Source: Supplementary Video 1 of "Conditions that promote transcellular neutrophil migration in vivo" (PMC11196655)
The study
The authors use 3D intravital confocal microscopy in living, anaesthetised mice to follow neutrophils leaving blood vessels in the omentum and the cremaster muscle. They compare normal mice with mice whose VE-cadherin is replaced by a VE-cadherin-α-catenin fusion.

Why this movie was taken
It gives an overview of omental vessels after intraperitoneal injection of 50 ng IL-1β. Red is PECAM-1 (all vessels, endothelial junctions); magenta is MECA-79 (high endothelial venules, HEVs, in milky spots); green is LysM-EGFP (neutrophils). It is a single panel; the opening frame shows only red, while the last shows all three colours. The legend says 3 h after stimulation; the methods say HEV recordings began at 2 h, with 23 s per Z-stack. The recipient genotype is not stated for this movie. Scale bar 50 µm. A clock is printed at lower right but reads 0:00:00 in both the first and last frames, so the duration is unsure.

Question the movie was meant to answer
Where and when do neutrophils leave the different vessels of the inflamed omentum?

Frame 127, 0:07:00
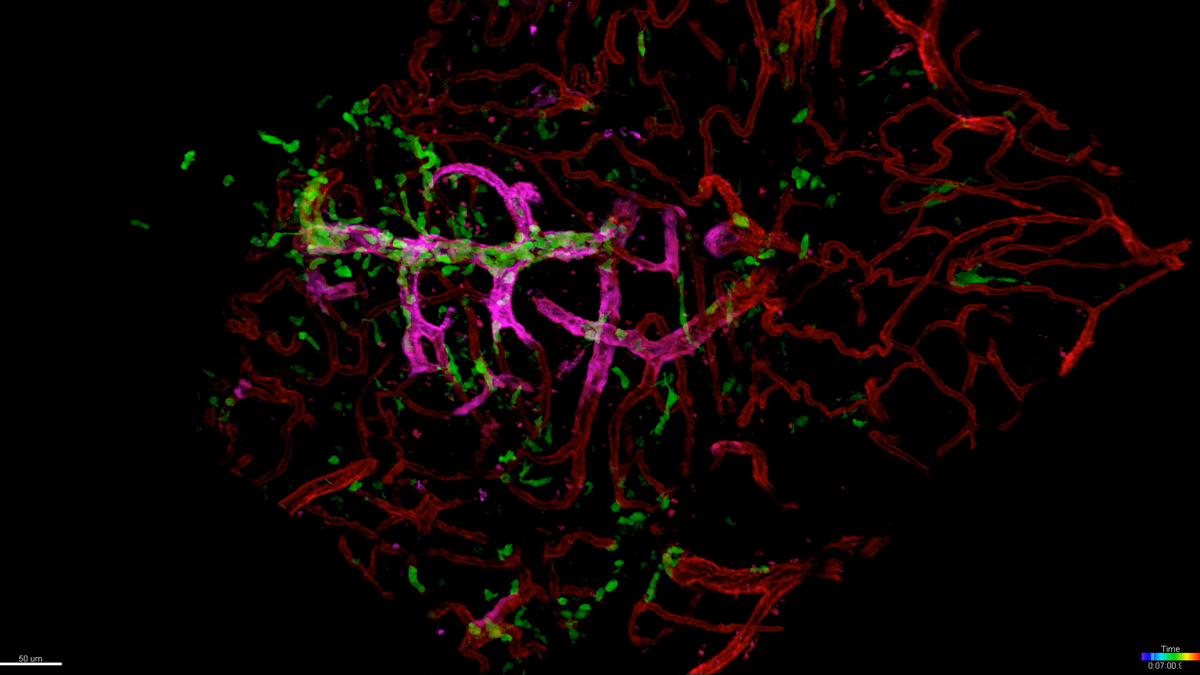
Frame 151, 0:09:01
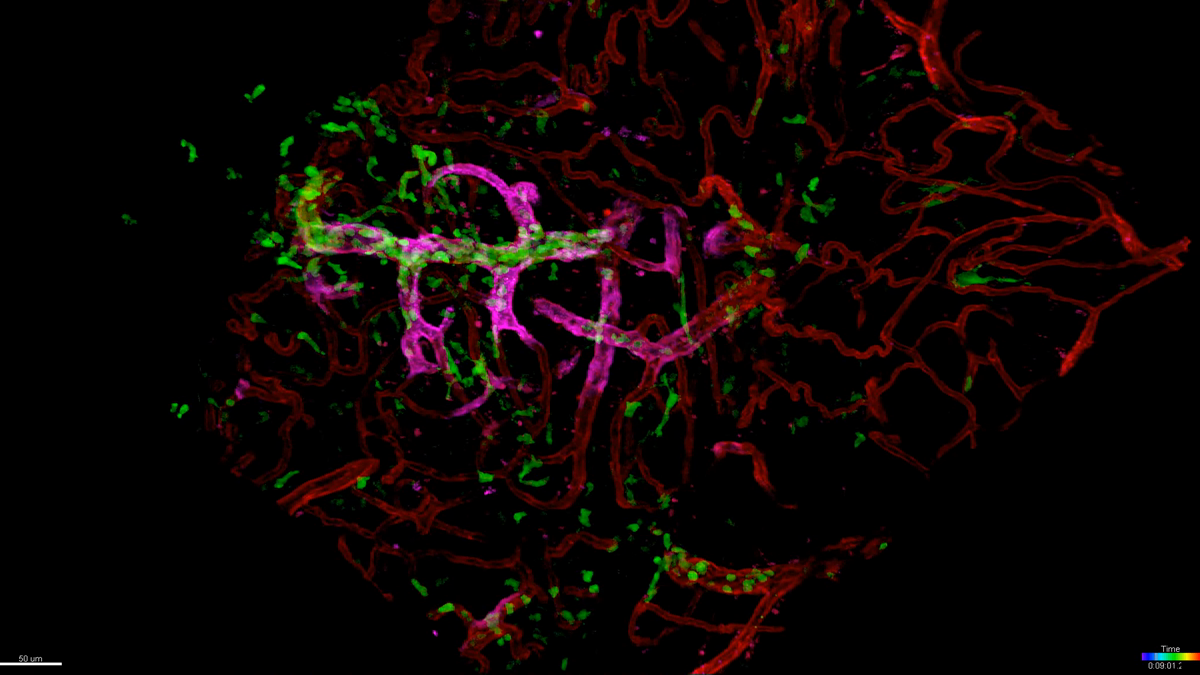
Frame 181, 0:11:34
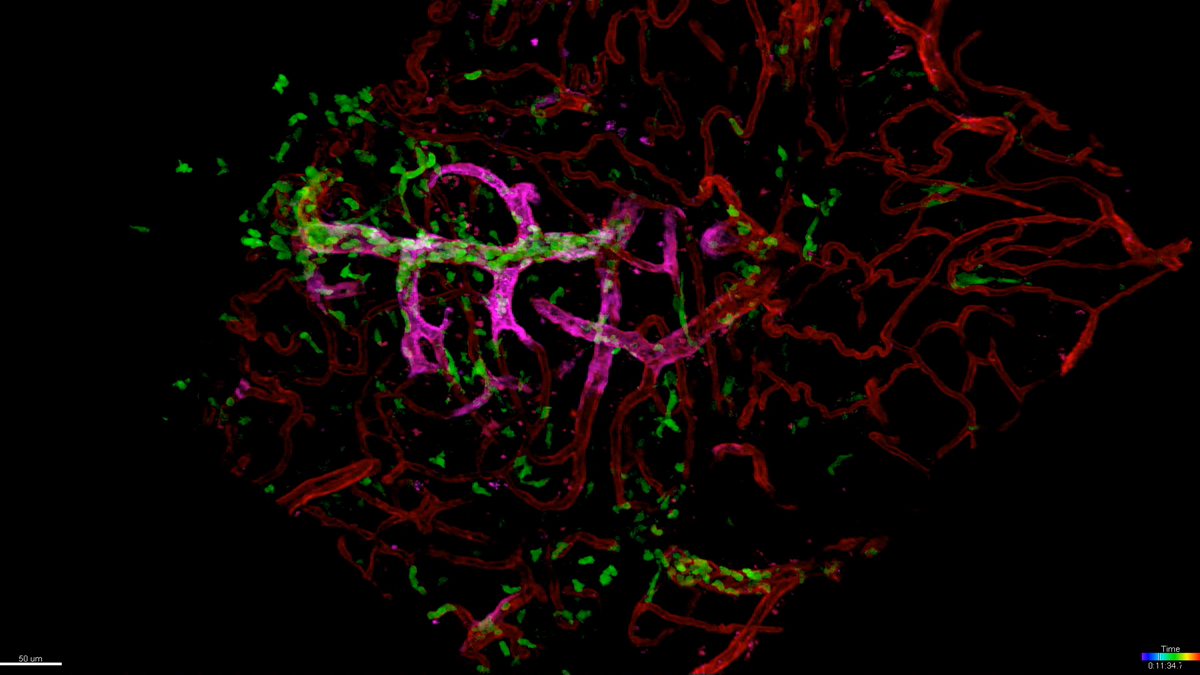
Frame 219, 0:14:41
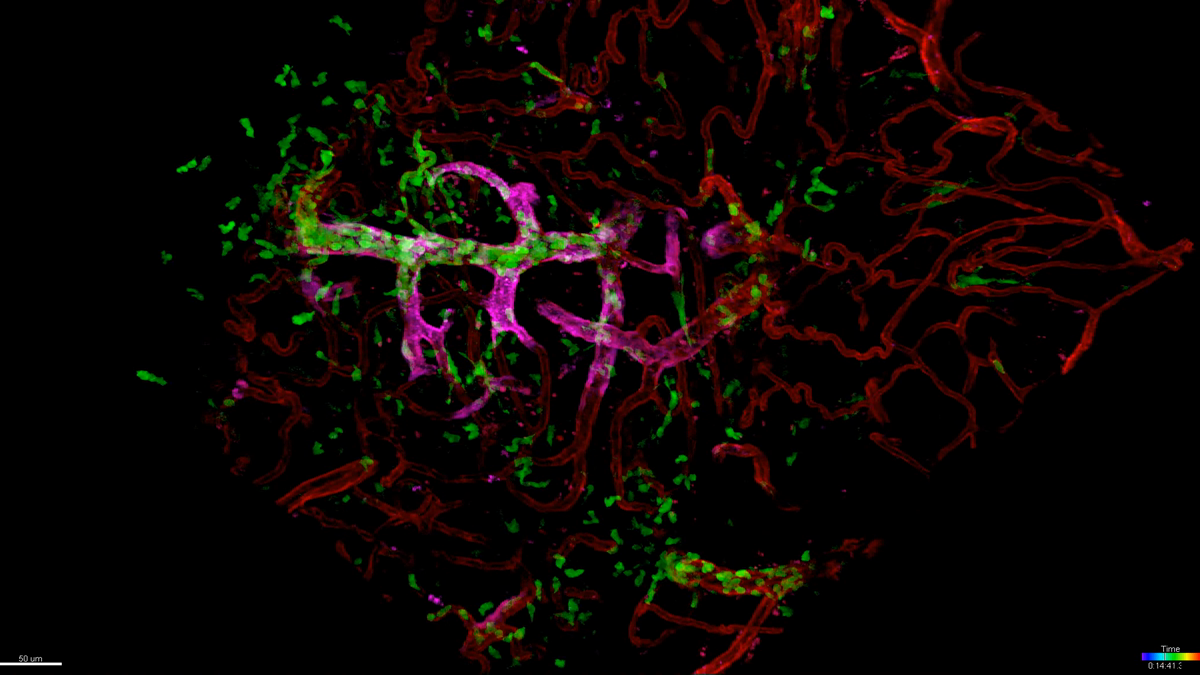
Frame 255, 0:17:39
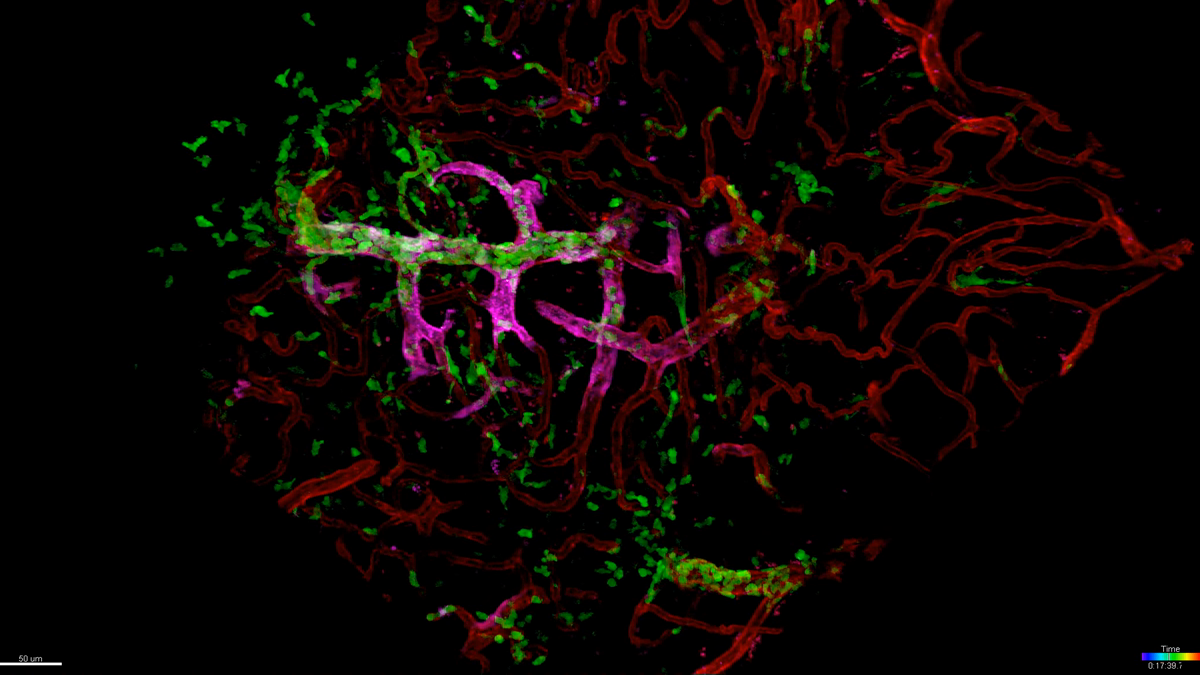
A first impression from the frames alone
An ordinary venule switches abruptly from nearly bare to neutrophil-lined while the HEV is already full. Seen: the venule carries few cells except at one end until frame 127. It has a string of separate rounded neutrophils along its length by frame 143, then a denser lining that covers most of the wall by about frame 307. Other MECA-79-poor vessels do not fill at the same moment. Inference: the near-simultaneous appearance along its length suits a change in flow or a threshold of endothelial activation better than slow filling from one end. It also shows that lasting accumulation does not need detectable MECA-79 sugars.

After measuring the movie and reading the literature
One ordinary vein loads neutrophils late, then fills
In one film of inflamed mouse omentum, a small vein without the high-endothelial marker stays almost empty of neutrophils for about 6 minutes, then fills steadily over about 15 minutes while the high endothelial vein in the same field is already full.

The deciding tests cannot be run here: no flow tracer, no adhesion-molecule label, one film, genotype unstated. What follows is kinetics from one vessel system; its cause is untested.

The first reader saw an ordinary omental venule go from nearly bare to neutrophil-lined while the high endothelial venule (HEV) was already full. The event is in the pixels; "abruptly" needs correcting. The file repeats each image about 24 times, with a new stack roughly every 2 min, so frames 127 to 143 are one step. In it, trunk coverage goes from 0.06, flat for four stacks, to 0.23, then climbs to 0.87 by about 22 min. A delayed ramp beats a single step: sharp onset, gradual filling. The HEV stays at 0.6-0.7 meanwhile and the trunk has almost no MECA-79. Wall pattern and width do not change at onset, so the "outside the imaged depth" refutation does not apply.

The other refutation, filling from one end, is partly met. About 80 um of trunk is seeded, patchily, in one step, but the right end lags and the side branch fills outward from the junction between about 14 and 30 min.

Against generalising: of 5 MECA-79-negative wide vessels, only 2 become lined. The second, U, has scattered cells early and no clean onset. The apparent later loading of a lower-left vessel was cells lying over it; I withdraw the claim of staggered onsets across several venules. "Others do not fill at the same moment" holds for the 4 compared, but a few small tiles elsewhere begin at stacks 5-6.

The likeliest reading is the known second wave on conventional venules. A fall in shear, or supply from connected vessels, is not excluded. Simultaneity cannot discriminate: at about 0.1 um per ms a blood-borne cell crosses the trunk in about a second.

The source paper reports the order: HEVs first, other venules later, with numbers catching up. Its Figs 2, 3 and 4 and S1 do not plot this loading. PMC4785224 had already followed a HEV and a PNAd-negative venule in one omental field and described luminal neutrophils in such venules, so MECA-79 independence is not new. What is left is one trunk's loading curve and one branch's outward filling. Videos 2 and 6 start already loaded and cannot test onset. Interest is low.

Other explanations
1. Local flow change (fall in shear, or flow restarting): about 25%. For: sharp, local onset. Against: no diameter change, which is weak evidence; i.v. anti-PECAM-1 reached the wall, so it was perfused at some time. Not excluded.
2. Supply from connected vessels, or adherent cells crawling on: about 15%. For: cluster at the left end before onset (0.2-0.4); the branch, and more loosely U, load outward from a junction. Against: the first step seeds 80 um within 2 min, too far for crawling. Flow direction unknown.
3. Artefact of focus, depth, drift or splicing for the onset itself: under 5%. The look of an instantaneous jump is, however, made by frames held for 2 min.

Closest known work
Nearest: PMC4785224 (opened). Same: LysM-EGFP omentum, a HEV and a PNAd-negative postcapillary venule in the same field, intensity plotted over 100 min (Fig. 1g), HEV dominant in the first 60-80 min, luminal neutrophils in PNAd-negative venules. Differs: TNF; those venules accumulated cells at 1 h but not after 3 h and showed mostly rolling; the text gives no sharp single-venule onset or branch-wise filling (its figure images could not be viewed). Left as new: only the time course of one trunk at about 2 min resolution and outward filling of its side branch. PMC11196655 (source, opened): gives the order, not the kinetics. PMC5438556 (passages opened): leukocyte adhesion set by venular endothelial programming; no onset timing. PMC11351379 (abstract only): heterogeneous endothelial activation in septic lung. PMC6699825 (abstract only): flow-dependent arrest in cremaster.

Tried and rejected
Splice or gap at frame 139: rejected. Focus, depth, drift: rejected. Threshold effect: rejected. Whole-field surge: not seen. Single-step switch: worse than a ramp in the trunk. Withdrawn from my first draft: "staggered onset across several ordinary venules". LL is overlying or extravascular cells, and U has scattered cells from 2-8 min. In the smaller vessels ramp and step fit about equally (U -87.5 against -87.6; LL -120.7 against -120.9; farR -121.3 against -123.0), so onset shape cannot be generalised. Trunk gradient not significant. A few tiles elsewhere also first cross at stacks 5-6, and the survey mixes luminal and overlying cells with its printout cut off. Widths at x 690 and 760 unusable.

